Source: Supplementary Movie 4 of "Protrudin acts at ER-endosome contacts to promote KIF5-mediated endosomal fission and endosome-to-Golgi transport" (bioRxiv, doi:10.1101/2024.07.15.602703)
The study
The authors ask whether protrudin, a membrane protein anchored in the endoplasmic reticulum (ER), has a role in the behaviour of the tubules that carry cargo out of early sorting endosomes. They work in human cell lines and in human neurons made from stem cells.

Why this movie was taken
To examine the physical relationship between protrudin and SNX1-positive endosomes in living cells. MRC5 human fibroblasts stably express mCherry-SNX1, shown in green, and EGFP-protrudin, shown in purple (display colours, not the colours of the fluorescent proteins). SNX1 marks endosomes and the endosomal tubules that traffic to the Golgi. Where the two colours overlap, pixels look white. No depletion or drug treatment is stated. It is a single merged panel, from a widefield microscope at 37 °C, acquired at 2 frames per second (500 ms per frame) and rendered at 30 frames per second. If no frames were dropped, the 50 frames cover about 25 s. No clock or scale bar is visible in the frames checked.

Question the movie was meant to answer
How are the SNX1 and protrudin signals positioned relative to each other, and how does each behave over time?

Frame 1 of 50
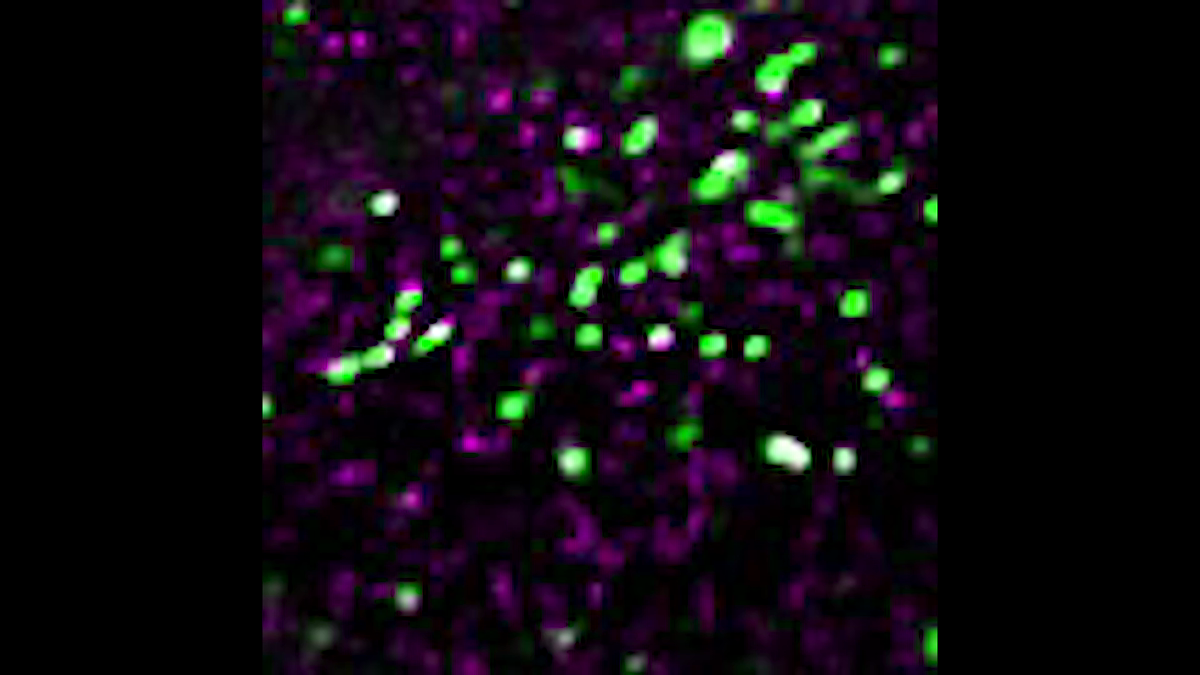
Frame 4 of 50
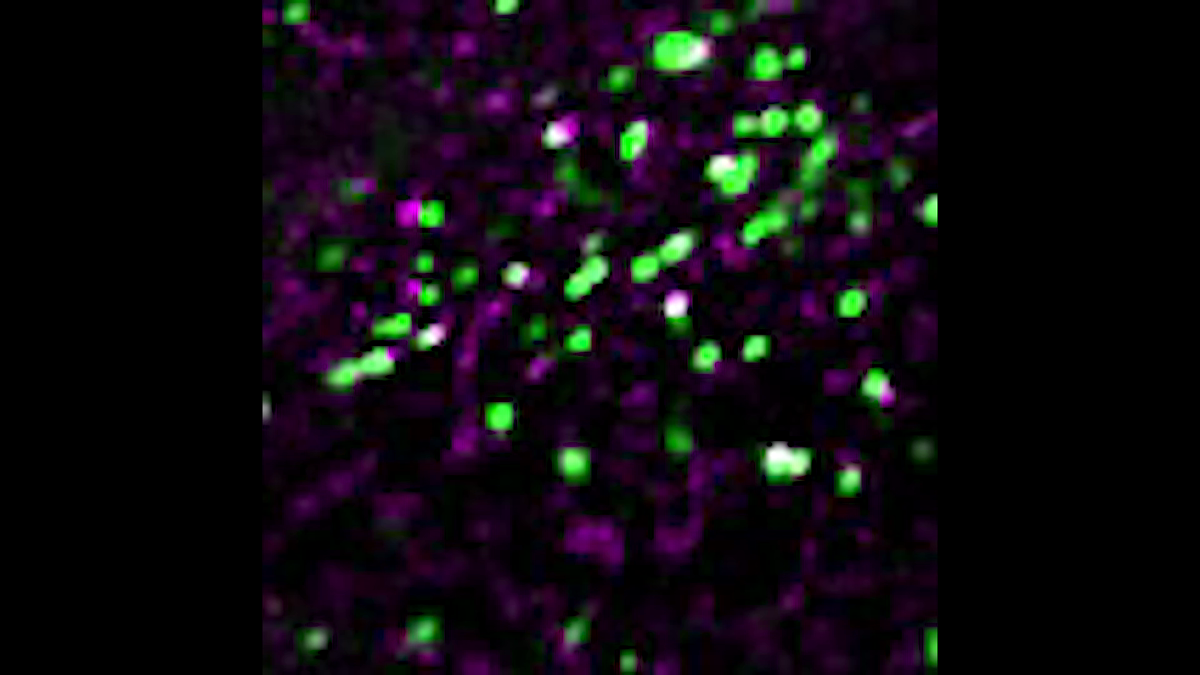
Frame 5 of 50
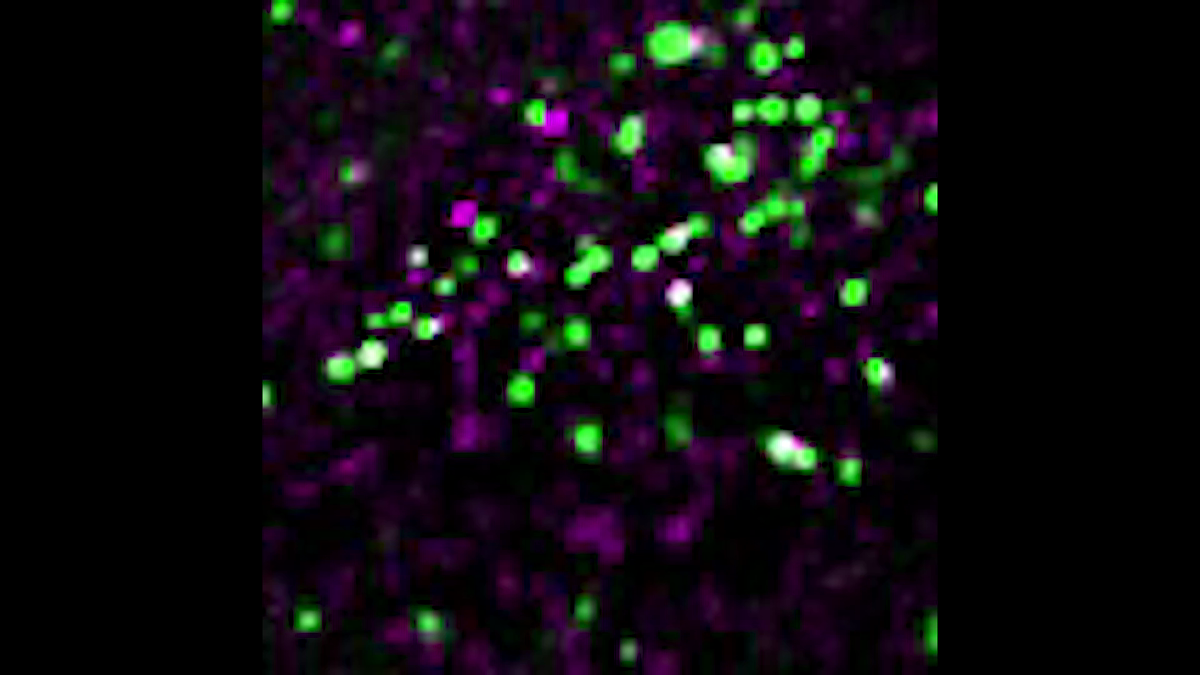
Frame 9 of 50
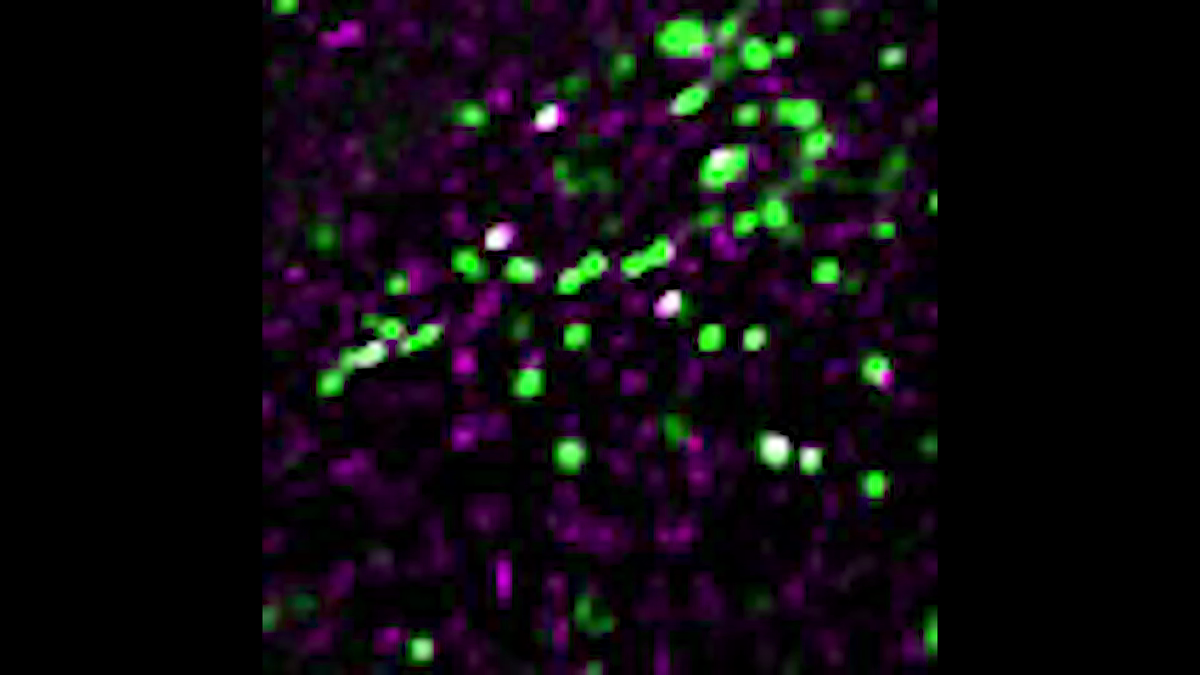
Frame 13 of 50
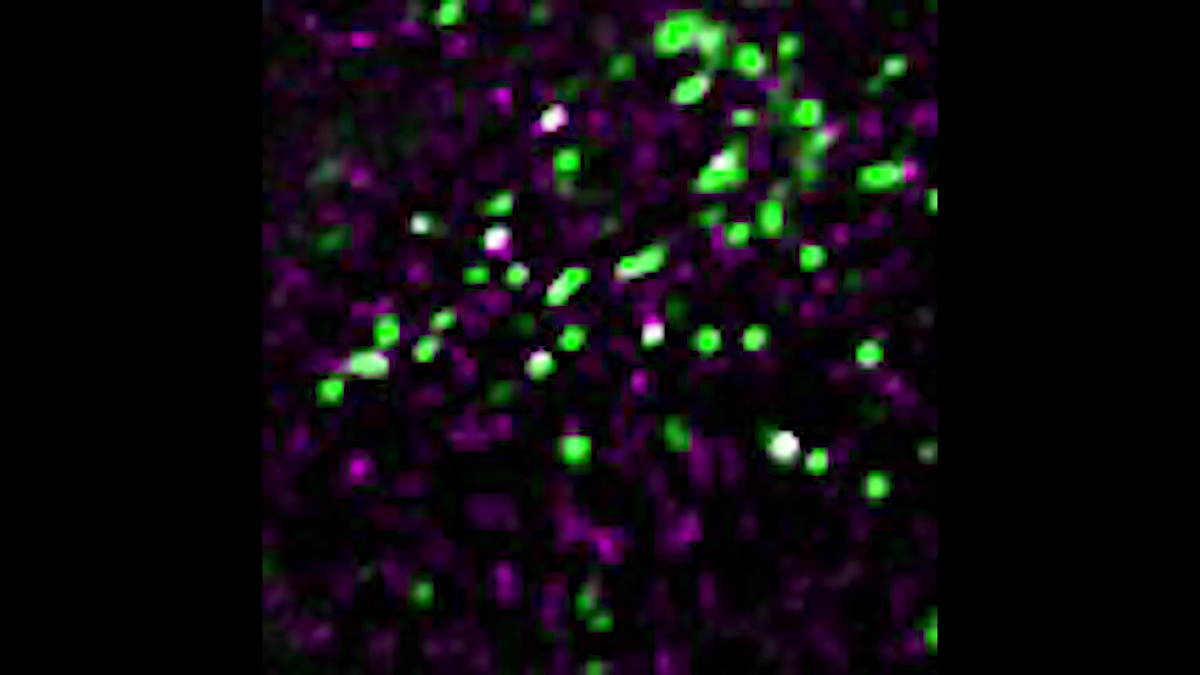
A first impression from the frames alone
An individual SNX1 endosome appears to change from protrudin-poor to protrudin-rich during the movie. Seen: at frame 1 both members are mainly SNX1. The right one becomes paler around frames 19-27, moves away from its partner after about frame 30, and shows clear protrudin by frames 47-50 near the lower-right protrudin-rich endosome, with dips on the way (for example frame 43). Its former partner stays mainly SNX1 and acts as an internal control. The notes stress shift, persistence or fading of protrudin, not gain. Inference: protrudin recruitment may follow endosome maturation (protrudin is known to bind Rab7 and PI3P) or arrival at a protrudin-rich ER region, on a timescale of seconds.

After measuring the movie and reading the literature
One endosome gains protrudin, unevenly, in 98 seconds
In one living human cell, one endosome that began with little detectable protrudin (a protein anchored in the endoplasmic reticulum) ended the roughly 98-second film with a clear spot of it, after falling back to near its starting level partway, while its neighbour stayed protrudin-poor.

What could not be tested comes first. There is no ER marker, Rab7 or PI3P reporter, z-stack, second cell or raw file, so why the protrudin signal changes is unknown. What can be judged is whether it changes, in one endosome of one cell.

It does. The endosome can be followed from beside its partner to its resting place by the bright, protrudin-rich endosome, with no swap seen. Its protrudin signal goes from about 80 to 155 grey levels while SNX1 falls from 215 to 174, taking the ratio from about 0.4 to 0.9. The partner stays near 50, and field-wide protrudin declines slightly, so bleaching works against the gain. In the three green-only movies, colour coding alone gave a false ratio of about 0.2 and never above 0.44 in 3,532 spots. The late signal lies well outside that; the early one sits close to its ceiling, so how little protrudin was there at first is uncertain. The separate protrudin panels of Figure 6A agree: faint at 0 s, bright at 96 s.

The change is not a clean switch. Protrudin rises by frames 17-26 with the endosome nearly still and its surroundings unchanged. It is high at frames 27-33, but in eight frames of the downward run it averages 86, the same as at the start (85), before returning at frames 47-50. Speed does not explain this significantly (rho -0.28, p=0.19), and channel delay alone does not, because the protrudin peak itself dims. A patch rotating or moving out of focus could produce it. A ready-made protrudin-rich stopping site is a poor explanation of the first rise: the site read 39-78 before arrival and 154-169 afterwards. The statistics are limited: a strict background null gave 0 of 400, but a looser one gave 5.5%.

The stated time base looks wrong by four. By eye, stills at 0, 32, 64 and 96 s match frames 1, 17, 33 and 49, so the movie lasts about 98 s.

The best explanation is a growing, fluctuating association with protrudin-bearing ER. That it is contact is inferred, and maturation is untested. Of 20 other long tracks, 3 gained and 2 lost at least 40 levels, but several are crowded, so no frequency is claimed. The passages read in the preprint describe co-trafficking, not acquisition. Protrudin recruitment to late endosomes, more contact with maturation, and stochastic protrudin hand-offs are already described. This is one new example of a known kind.

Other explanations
1. Axial movement or rotation bringing an existing protrudin patch in and out of view: about 0.2. Fits the dips; cannot be excluded in single-plane widefield.
2. Arrival at a protrudin-rich ER site as the whole cause: about 0.07. For: P is high again at frames 47-50. Against: the first gain precedes the journey; the stop site read 39-78 before arrival and 154-169 afterwards.
3. Docking of a small protrudin-positive vesicle, or an unseen track swap: about 0.08. No swap seen; the frame 27-29 excursion is the weakest stretch, but the rise had begun by then.
4. SNX1 dimming or defocus alone: about 0.03. P itself nearly doubles while G falls about 20%.
5. Video colour artefact: about 0.02 for the late signal (0 of 3,532 green-only spots above 0.7; Fig 6A agrees). It may account for much of the early level.
6. Motion between sequential channel exposures: may offset colours in frames 28, 29, 33, 34. The lag over all tracks was weak (slope -0.22, r -0.25, n=107). It does not explain own-peak gain or dips.

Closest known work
Nearest opened: PMC10243584, review (passages): ER-endosome contacts increase from Rab5 to Rab7 (citing Friedman 2013) and protrudin/FYCO1 hand-offs occur stochastically as late endosomes move (citing Raiborg 2015). Left as new: one SNX1 endosome whose protrudin signal rises, falls back and rises again within 98 s.
- Source preprint 10.1101/2024.07.15.602703 (opened): same movie; co-trafficking puncta, no acquisition described in the passages read.
- PMC7371716, Elbaz-Alon 2020 (passages): protrudin is recruited to Rab7 late endosomes; no timed gain on an SNX1 endosome in the passages read.
- PMC10356898 (passages): late endosomes contact protrudin ER in phagocytosis; no per-endosome gain in the passages read.
- PMC9806675 (abstract in search only): SNX1-VAPB tethering to ER under starvation; not opened.
- PMC3608491, Friedman 2013: attempted, not available. Raiborg 2015: not found; known here only through the review.

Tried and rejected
- First automatic track lost the endosome at frame 28 (G=57); corrected by hand.
- Displaced-path null crossed other endosomes (5.5% as large); a second null on SNX1-free points gave 0/400, but those points are fixed, not moving, so it is the easier test.
- Dips caused by movement: not significant. Dips caused by channel lag alone: not supported, since own-peak P dips too.
- 'Carried along steadily' and 'regained on stopping because it stopped': withdrawn; P fell to baseline during the run and was high in some moving frames.
- Unique to this endosome: not supported (3 gains and 2 losses of at least 40 in 20 other tracks). Tracks 5, 24 and 28 lie in or start in crowded spots (tracks 5 and 20 end at the same place; track 28 starts near the bright endosome), so no switching frequency is claimed.
- Ratio line of a check: wrong column, discarded.

